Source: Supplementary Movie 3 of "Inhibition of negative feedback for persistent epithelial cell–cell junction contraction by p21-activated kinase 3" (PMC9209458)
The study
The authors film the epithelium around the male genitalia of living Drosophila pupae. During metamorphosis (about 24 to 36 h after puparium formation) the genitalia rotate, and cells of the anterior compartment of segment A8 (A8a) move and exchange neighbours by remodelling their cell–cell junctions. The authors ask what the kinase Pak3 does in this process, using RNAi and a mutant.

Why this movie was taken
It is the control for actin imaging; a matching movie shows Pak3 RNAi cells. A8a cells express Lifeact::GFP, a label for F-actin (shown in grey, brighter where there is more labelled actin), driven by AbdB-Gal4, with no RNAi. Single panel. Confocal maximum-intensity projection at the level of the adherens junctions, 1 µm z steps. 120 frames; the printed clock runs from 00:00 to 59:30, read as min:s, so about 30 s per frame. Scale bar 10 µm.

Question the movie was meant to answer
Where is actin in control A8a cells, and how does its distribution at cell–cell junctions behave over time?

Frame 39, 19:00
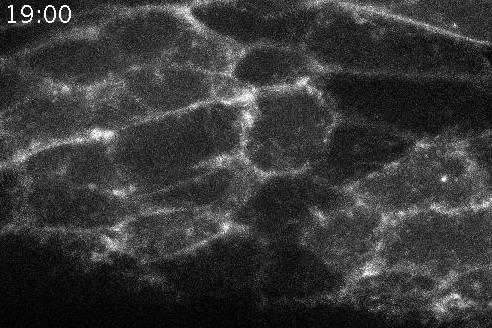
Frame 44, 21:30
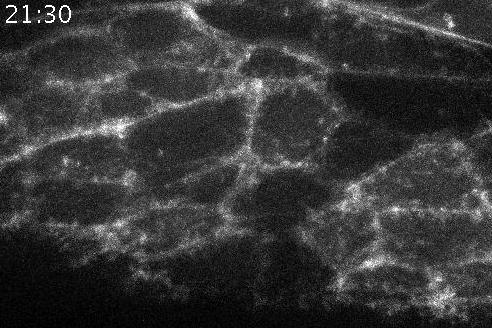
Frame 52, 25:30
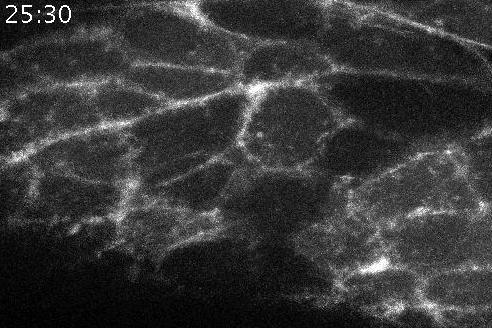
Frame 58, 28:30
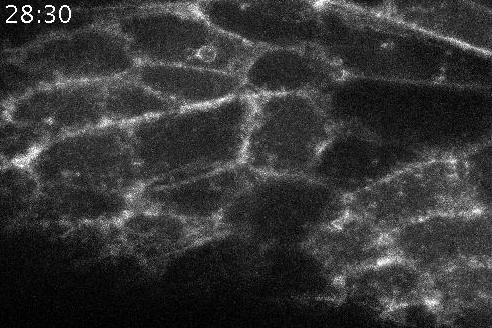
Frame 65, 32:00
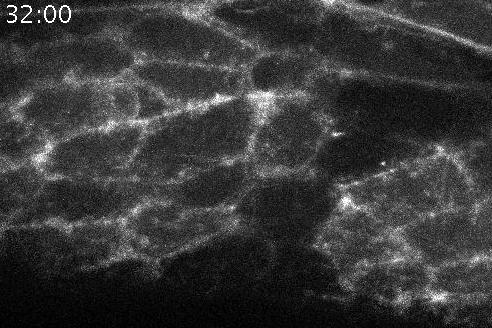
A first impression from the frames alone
Repeated F-actin focusing at one vertex does not shorten the contact, which ends slightly longer. Seen: Lifeact gathers into a dense focus where this contact meets the cable (near 25:30, 32:00-34:00, 42:00-44:00 and 54:30). Between these times it spreads along the contact as a broad band (28:30, 37:30). The contact shortens by only about 1 µm at 25:30 and recovers, then reads about 7 µm at 15:00 and 9 µm at 55:30 in the notes. Known: actomyosin enrichment is usually linked to junction shrinkage. Inference: these foci may be load-bearing or failed pulses that lack a ratchet, or may serve the vertex rather than the contact. Some changes coincide with depth shifts, but the redistribution within one contact is less easily explained by depth.

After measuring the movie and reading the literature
Actin gathers at a corner without lasting shortening
At one cell contact in one control fly movie, three bouts of actin gathering at a corner were each followed by recovery of contact length rather than lasting shortening; two of the bouts look like bulges mainly into one cell, but what they are and what they do was not tested.

What could not be tested comes first. There is no membrane, myosin or adhesion label, no z-stack and no second control actin movie, so what the foci are, and whether they pull on or resist anything, is untested. Everything below concerns one contact in one movie.

Seen: actin does redistribute between the vertex and the contact. After 3 of 3 foci that can be followed, the contact did not stay shorter; the fourth lies too near the dimming end. Three estimators agree that it ends longer, about 7 to 8.5-9.2 µm, but not on when. The 1 µm dip at 25:30 appears in two of three.

The four foci are not alike. Two (about 31:30-38:00 and 42:00-46:30) have side patches, strongest in the rounded cell; two are compact vertex spots. The first grows as a wedge with a ring-like loop and begins one-sided; during the second the mirror side rises too (about 50 against 105). I read these as protrusions at about 50%; a fold of cortex entering the projection remains possible, as the patch tracks mean brightness (r=0.44) though not sharpness (0.08).

Contact length and actin show no lag-0 coupling beyond shifted data. Yet the side patch follows shortening by 1-2 minutes (r about -0.45). That was not tested against chance, but it fits the paper's finding in Pak3 RNAi that large protrusions start at shortening junctions, and it keeps the first reader's failed-pulse idea alive at about 20%.

The contact tilts: end offset grows from 1.2 to 5.3 µm. I first took row sliding to explain this. Registration supports only part, about 1.5-1.8 of 4 µm for most windows, and early on the upper-right tissue lagged the lower-left.

A thick-actin detector finds this vertex as the main hotspot here and finds more than four times the area in Movie 4, so it sees the known case, with one movie per genotype.

The paper already shows small control protrusions, says they have no obvious correlation with junction dynamics, and finds no large ones on over 97% of control junctions. My second patch fails the >3 µm width test and the first passes only around frames 76-79, so no claim to the Pak3 class is made. Reversible junction fluctuations in control notum and vertex accumulation cycles are known, so a contact that gathers actin and does not shorten within an hour is close to ordinary. Interest is low.

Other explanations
(1) Failed contractile pulses (first reader), about 20%. FOR: shortening tends to precede the side patch by 1-2 min (r about -0.45), watershed minima at 65-69 and 87-90 coincide with patches. AGAINST: that estimator is pulled by the patch, lag-0 no better than shifts, the 25:30 dip is method-dependent, no myosin label. It overlaps with the protrusion reading, since the paper links large protrusions to shortening junctions in Pak3 RNAi.
(2) Cortex or lateral wall entering the projection, about 20%. FOR: brightness correlation 0.44, sinking and dimming field. AGAINST: local, smooth over minutes, sharpness correlation 0.08. No z-stack, so not excluded.
(3) Vertex reinforcement under load, about 10%. FOR: compact spots at 25:30 and 54:30, several contacts converging by frames 102-112. AGAINST: tension not measured; does not explain the wedge.

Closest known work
Nearest: PMC9209458 (source, opened): same tissue, label and protrusions; repeated large protrusions with re-extension shown for Pak3 RNAi. Left as new: one control contact with two sizeable patches at the same vertex, at most one marginally in the large class.
PMC6037471 (opened, passages): E-cadherin and myosin II accumulate and disperse at germband vertices, peak enrichment coincides with length stabilization; not F-actin wedges, and contacts shorten.
PMC5703647 (opened, passages): reversible junction-length fluctuation in control pupal notum; no actin foci.
PMC5589913 (opened, passages): contraction steps reverse without Rab35; a loss-of-function case.
PMC4682055, PMC5997448 (abstracts only): biased remodelling in this tissue; cell sliding in hindgut.

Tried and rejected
Row sliding as the full cause of lengthening: registration explains under half with most windows. Claim that both patches meet the paper's large class: not supported. Claim that the mirror cell does not respond: wrong for the second patch. Lag correlations: sign and best lag vary with estimator, only lag 0 had a null. Other extent measure included the cable (values to 4.3 µm, r=0.69 with length) and is not used. Line intersection is noisy (0.35 µm frame to frame) and overshoots the cable. First drift script failed, rerun.

